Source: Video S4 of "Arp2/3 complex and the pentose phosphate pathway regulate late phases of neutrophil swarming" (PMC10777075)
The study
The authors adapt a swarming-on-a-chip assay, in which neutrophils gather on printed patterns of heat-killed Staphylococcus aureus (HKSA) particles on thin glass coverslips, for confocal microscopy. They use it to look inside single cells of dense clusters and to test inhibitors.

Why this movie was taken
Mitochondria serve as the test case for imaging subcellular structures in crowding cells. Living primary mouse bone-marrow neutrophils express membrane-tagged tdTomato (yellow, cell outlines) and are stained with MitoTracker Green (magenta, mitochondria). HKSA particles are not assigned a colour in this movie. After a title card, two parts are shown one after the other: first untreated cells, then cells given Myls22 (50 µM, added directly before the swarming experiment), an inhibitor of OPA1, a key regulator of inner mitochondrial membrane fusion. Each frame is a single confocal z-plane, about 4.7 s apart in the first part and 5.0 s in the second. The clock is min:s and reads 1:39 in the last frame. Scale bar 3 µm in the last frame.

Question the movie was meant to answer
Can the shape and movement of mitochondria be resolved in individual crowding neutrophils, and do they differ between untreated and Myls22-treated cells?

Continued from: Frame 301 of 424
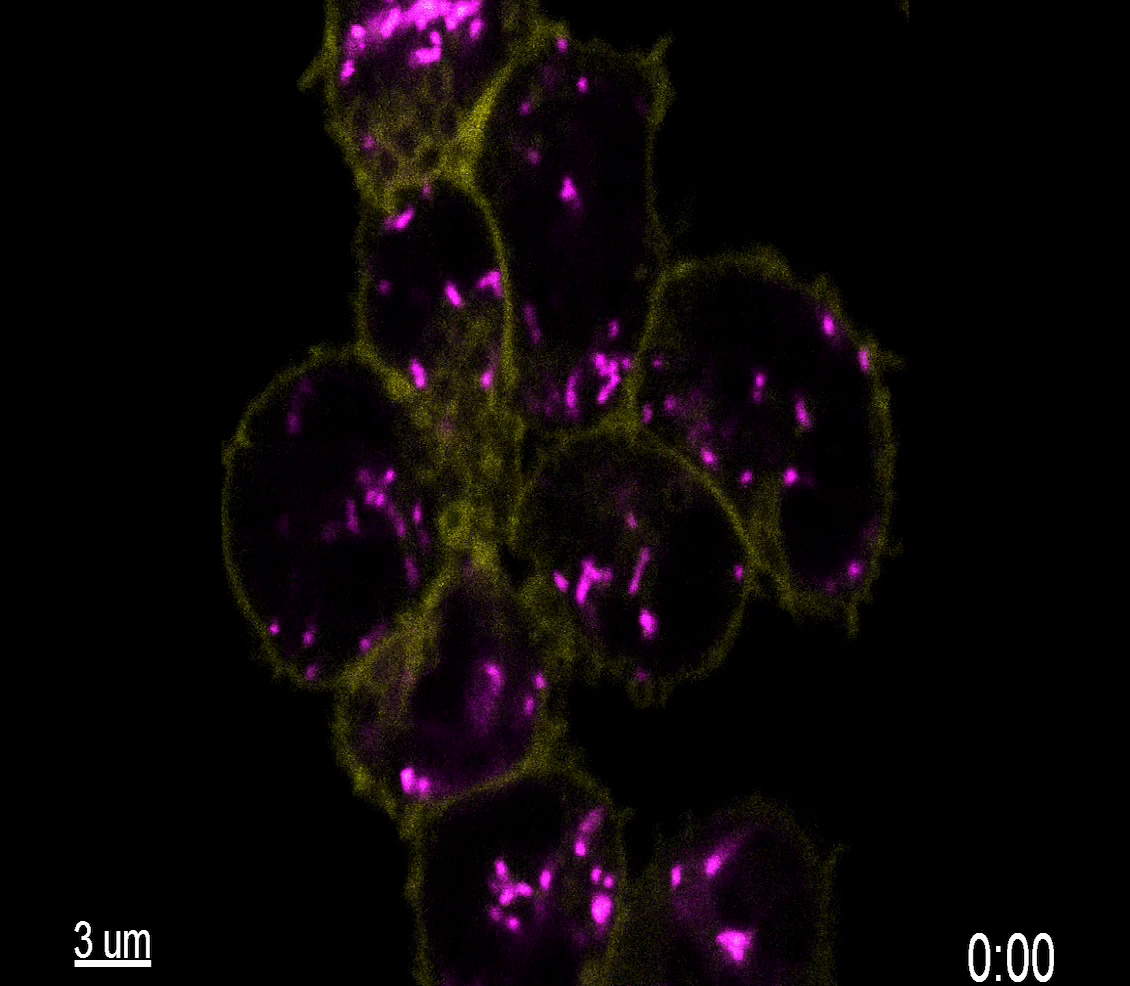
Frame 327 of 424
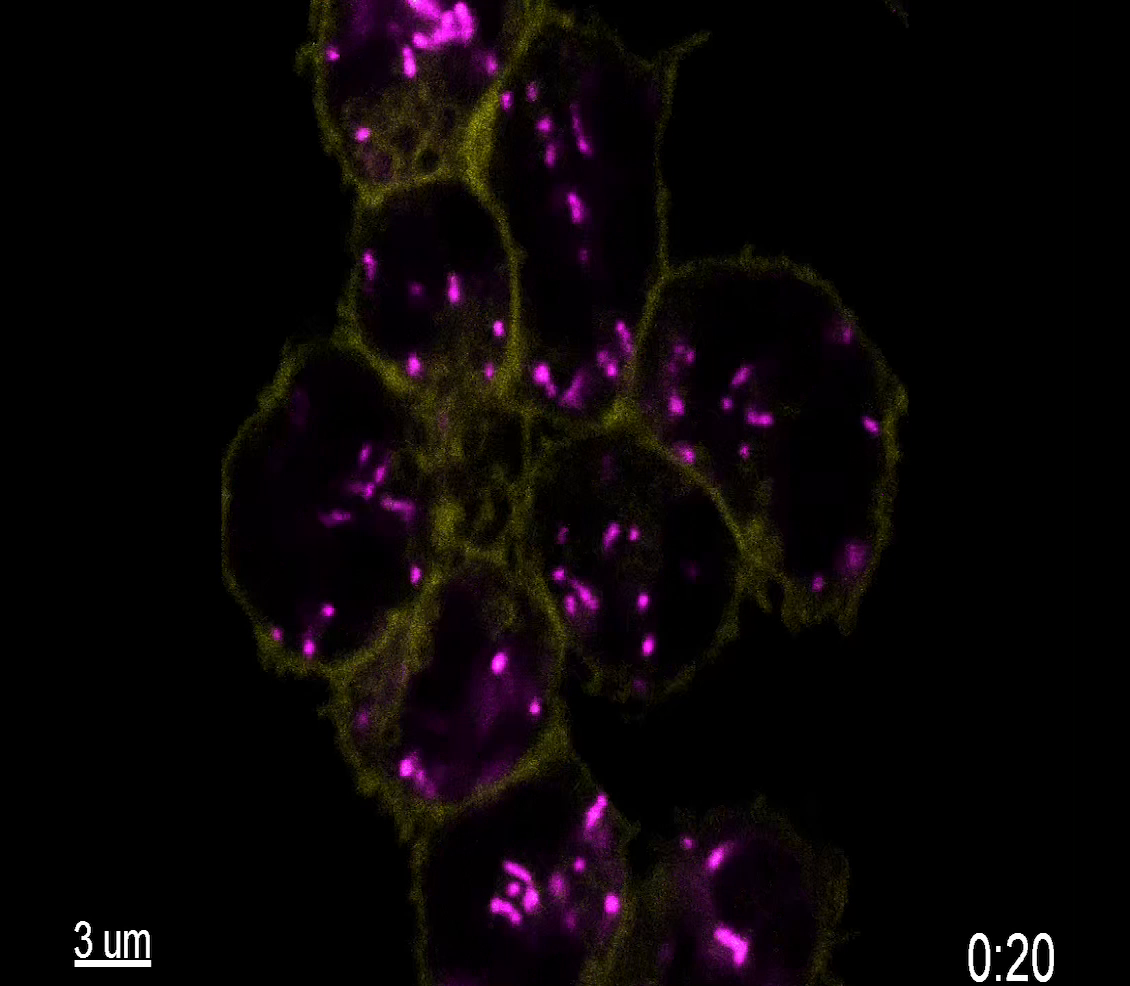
The Myls22-treated neutrophils keep their mitochondria as mostly short rods and dots over 20 s, in several cells, which supports fragmentation better than a single section could. In the rounded cell, the branched piece appears as a cluster of dots by 0:05, and only short pieces remain in plane at 0:20; it may have been several touching mitochondria, or have tilted. Its straight rod is also lost, but division is not resolved; other short pieces there lie roughly in line with where it was. The tall upper cell still shows rods of 1.5 to 2 µm, so shortening remains incomplete.

These mitochondria still move: short rods shift and regroup within 5 s while many outer borders stay nearly still, so OPA1 inhibition has not stopped intracellular motion. Speeds cannot be compared reliably because look-alike pieces are hard to track.

The cells remain active at their edges. One extends a thin corner spike, and the mottled membrane between cells resolves into thin walls around dark gaps, supporting folded or overlapping surfaces. Membrane rings in the uppermost cell, up to about 1 µm wide, may be vacuoles or phagosomes.

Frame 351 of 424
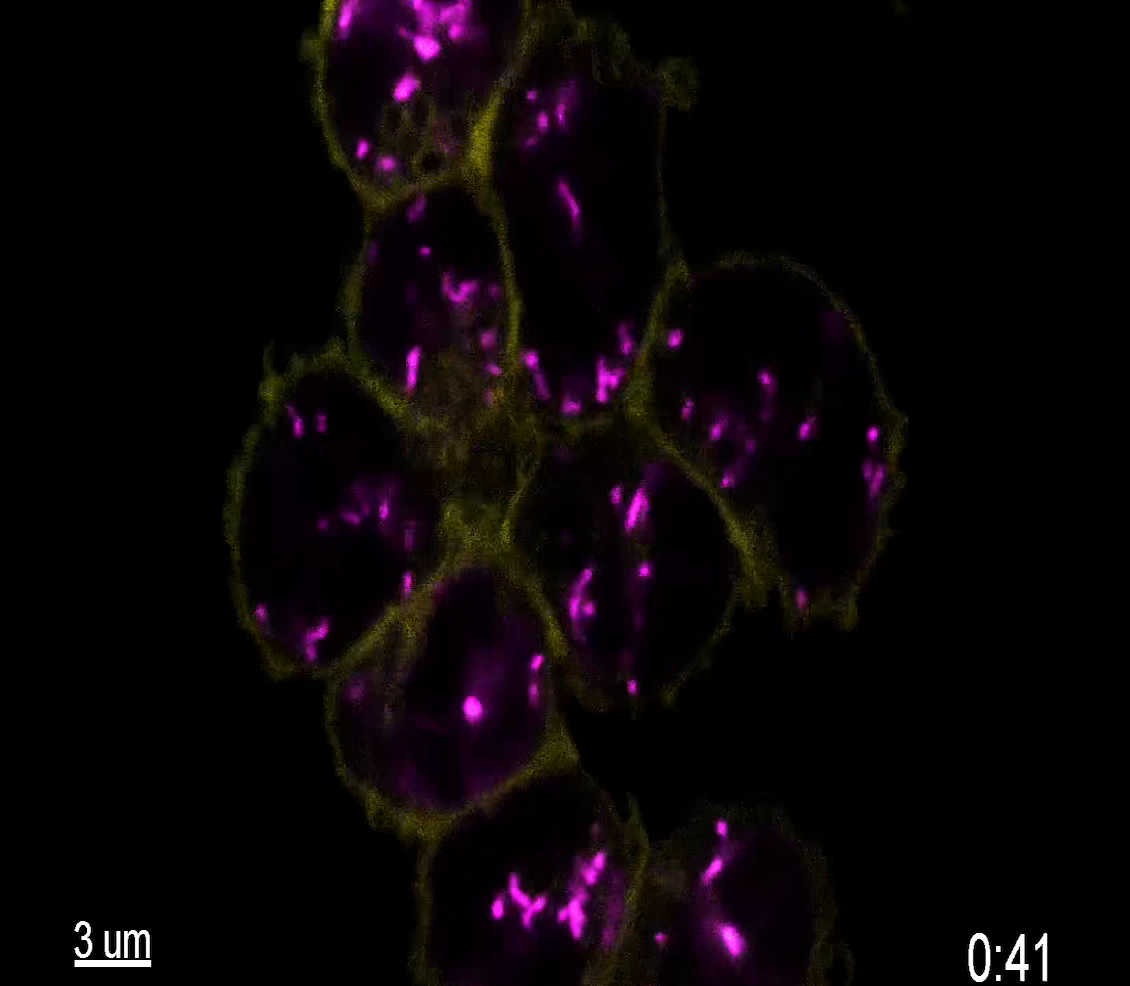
The Myls22-treated neutrophils still carry mostly short mitochondria, but some pieces now clearly line up. In the rounded cell, the loosely aligned dots form a row about 5 µm long at 0:30 that persists to 0:41, with faint signal between some of them. The row runs along the edge of a MitoTracker-poor zone, perhaps a nuclear lobe that confines the mitochondria. These could otherwise be short mitochondria along one microtubule or a thin, beaded tubule; the section cannot decide. Branched or chained pieces about 2 to 3 µm long also appear in the lower cell and along a neighbour's outer border, though the border chain breaks up in plane within about 10 s. Fragmentation therefore looks substantial but incomplete, and regrouping alone does not show fusion.

The cell surface is busy too. The corner spike curls into a hook by 0:25 and is a compact knob by 0:41, probably a thin protrusion folding back. The rounded cell bulges into the gaps between cells. Membrane rings in the uppermost cell persist, favouring stable vacuoles or phagosomes over passing folds.

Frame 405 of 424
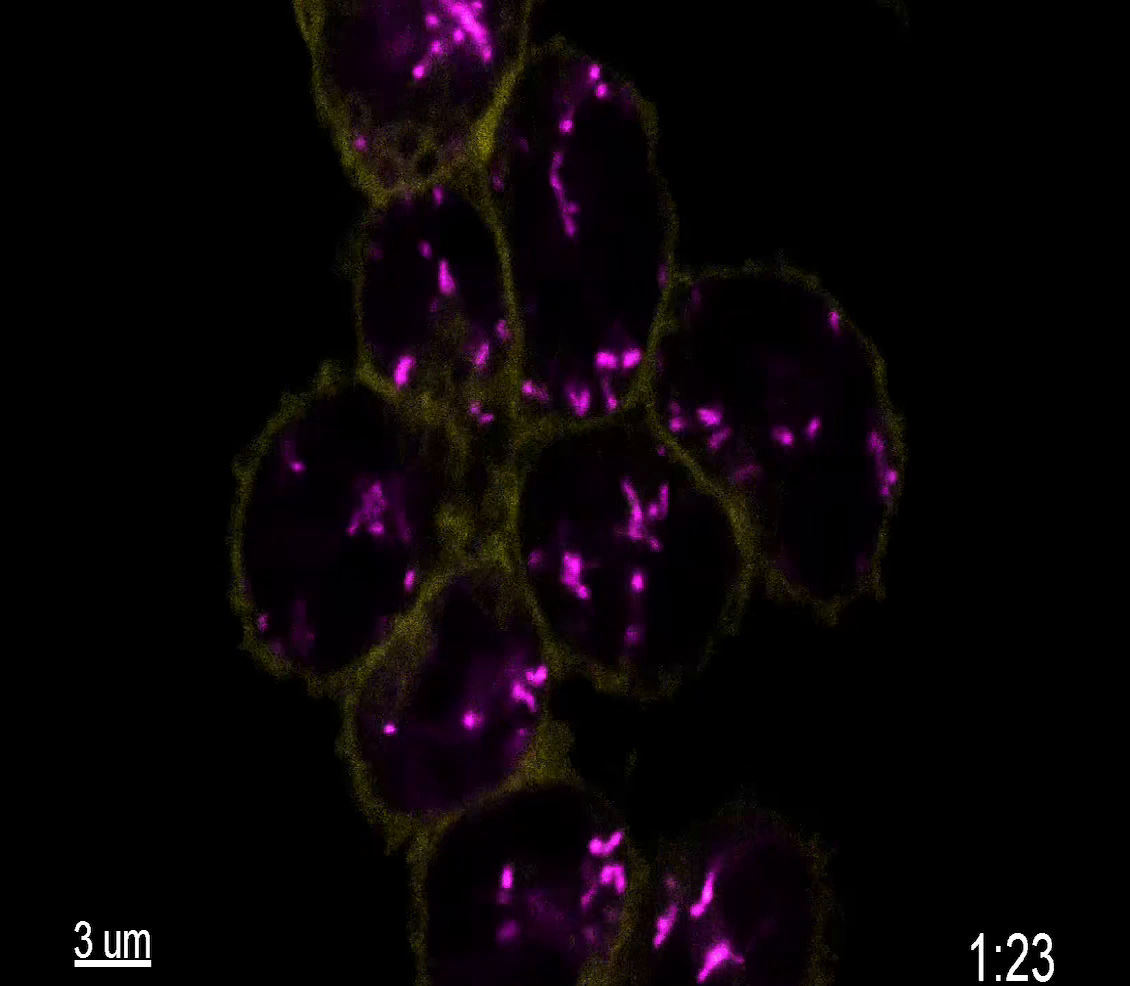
The Myls22-treated neutrophils keep a mostly short mitochondrial population for another 42 s, though some longer forms appear. In the tall cell near the top, a rod of about 1.3 µm becomes a strand of just over 2 µm, with dots lined up beyond it. In the lower-right cell, a strand of about 3.5 µm at 1:02 is pinched in two at 1:07, looks continuous again at 1:13, and from 1:18 is two rods that lie roughly 1 µm apart by 1:23. That could be fission, or touching rods shifting in the section; the earlier pinch that healed within 5 s favours caution. So OPA1 inhibition has probably not abolished elongated forms, and aligned pieces alone do not show fusion.

In the rounded central cell, the row of dots largely persists, although its upper end becomes a forked piece. Its lasting alignment fits confinement beside a nuclear lobe, a shared microtubule track or a partly hidden, beaded tubule.

The knob on the tall cell is lost by 1:18, probably resorbed, and the right-hand cell loses its lower corners. These cells remodel their edges but stay largely in place. The uppermost cell's membrane rings also persist, as expected of vacuoles or phagosomes.

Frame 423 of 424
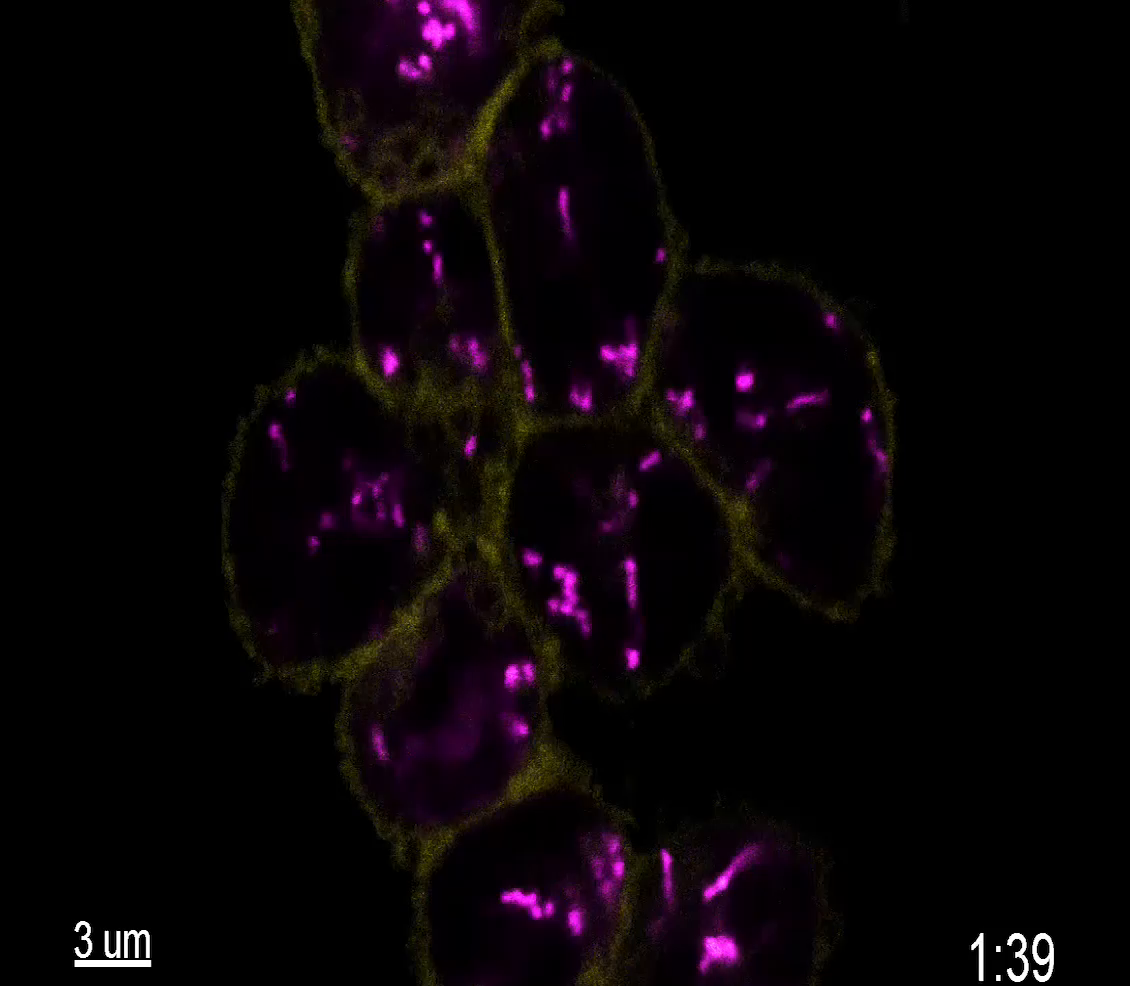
The Myls22-treated neutrophils end with mostly short mitochondria that still move, align and briefly form chains. In the tall cell, pieces join in the section into a strand about 5 µm long at 1:28, then return to dots and a short rod of 1 to 1.5 µm by 1:39. In the central cell, the forked piece breaks up while dots along the same line become a rod, fade and reappear. Such rapid reversals fit beaded or neighbouring mitochondria bending through the plane better than repeated fusion and fission.

The lower-right cell's two rods stay apart through 1:39, and the outer one now lies along the cell's border. They are therefore probably separate mitochondria by now, but whether one divided or two touching ones parted was not resolved.

Mitochondrial shape and movement are therefore readable in single crowded cells. The shift from long, folding tubules to shorter pieces agrees with reduced OPA1-dependent fusion, while motion clearly persists. With one field per condition and looser packing here, the movie supports a difference in shape but cannot establish its size or a difference in speed.

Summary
Swarming neutrophils pack together while their mitochondria are folded, transported and reshaped inside them. Mitochondrial length depends on fission balanced against fusion, and OPA1 is known to join inner membranes. Lengths here allow for a 1.4-fold lengthwise stretch of the picture.

In untreated cells (0:00–1:35), many mitochondria were tubules of 2–5 µm. In one large cell a network changed from an angular frame (0:20) to parallel strands (0:55), a tight mesh (1:10) and a long spindle (1:25), then splayed like a brush (1:35). Apparent breaks often reversed: a straight link present at 0:05–0:10 returned along the same path at 0:45, and a two-piece fission candidate was one branched tubule at 1:00–1:10. Movement beside nearly still borders points to internal forces, probably motors and cytoplasmic flow, though some cells also shifted.

The Myls22-treated cells (0:00–1:39) were rounder, less tightly packed and held mostly short rods and dots. These pieces still moved and aligned, sometimes forming chains of 3–5 µm. Shortening was therefore incomplete, as expected if fission continues with reduced fusion. No fission or fusion event was confirmed.

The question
Partly. Individual crowded cells clearly reveal the shape and movement of their mitochondria: membrane outlines assign most of them to a cell, and tubules refold between time points (frames 89–209). Hazy, overlapping borders leave some assignments uncertain.

Shape differs: untreated cells have long tubules and meshes (frames 115, 177), whereas Myls22-treated cells have mainly short pieces from start to finish (frames 301, 423). The measured gap is modest, because many untreated tubules are also cut short by the section: pieces over 2 µm are about twice as frequent without the drug. The direction matches the fragmented mitochondria of OPA1-deficient neutrophils (PMC6063938). Movement persists under Myls22, but a difference in speed cannot be judged because tubules leave the plane and short pieces look alike. One field per condition, different packing, no vehicle control in this movie and single sections prevent firm attribution to OPA1 or a reliable effect size.

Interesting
1. Short mitochondria in the central treated cell lie roughly in line from 0:00, as a clear row from 0:30 to 1:39. The row follows the edge of a MitoTracker-poor zone, so a nuclear lobe may confine it. They may instead share a microtubule, although OPA1-deficient neutrophils fail to build a microtubule network when activated (PMC6063938), or be separate matrices linked by continuous outer membrane. The alignment is fairly certain, its cause is not. Label nucleus, microtubules and outer membrane, and photoactivate a matrix protein to test continuity.

2. One large untreated cell gathers its network into a bundle, mesh and spindle up to 8–9 µm long, and a strand moves about 1 µm as a unit (0:45–0:55) beside a still border. Microtubules or actomyosin flow might align it. The reorganisation is clear, although tilting contributes. Fast volumetric imaging with nocodazole or blebbistatin could separate these forces.

3. The uppermost treated cell has membrane rings up to about 1 µm wide throughout (0:00–1:39). They could be phagosomes holding bacterial particles, drug-related vacuoles or persistent folds. Their persistence is fairly secure, their identity is a guess. Labelled HKSA, a pH sensor, z-stacks and vehicle controls would help.

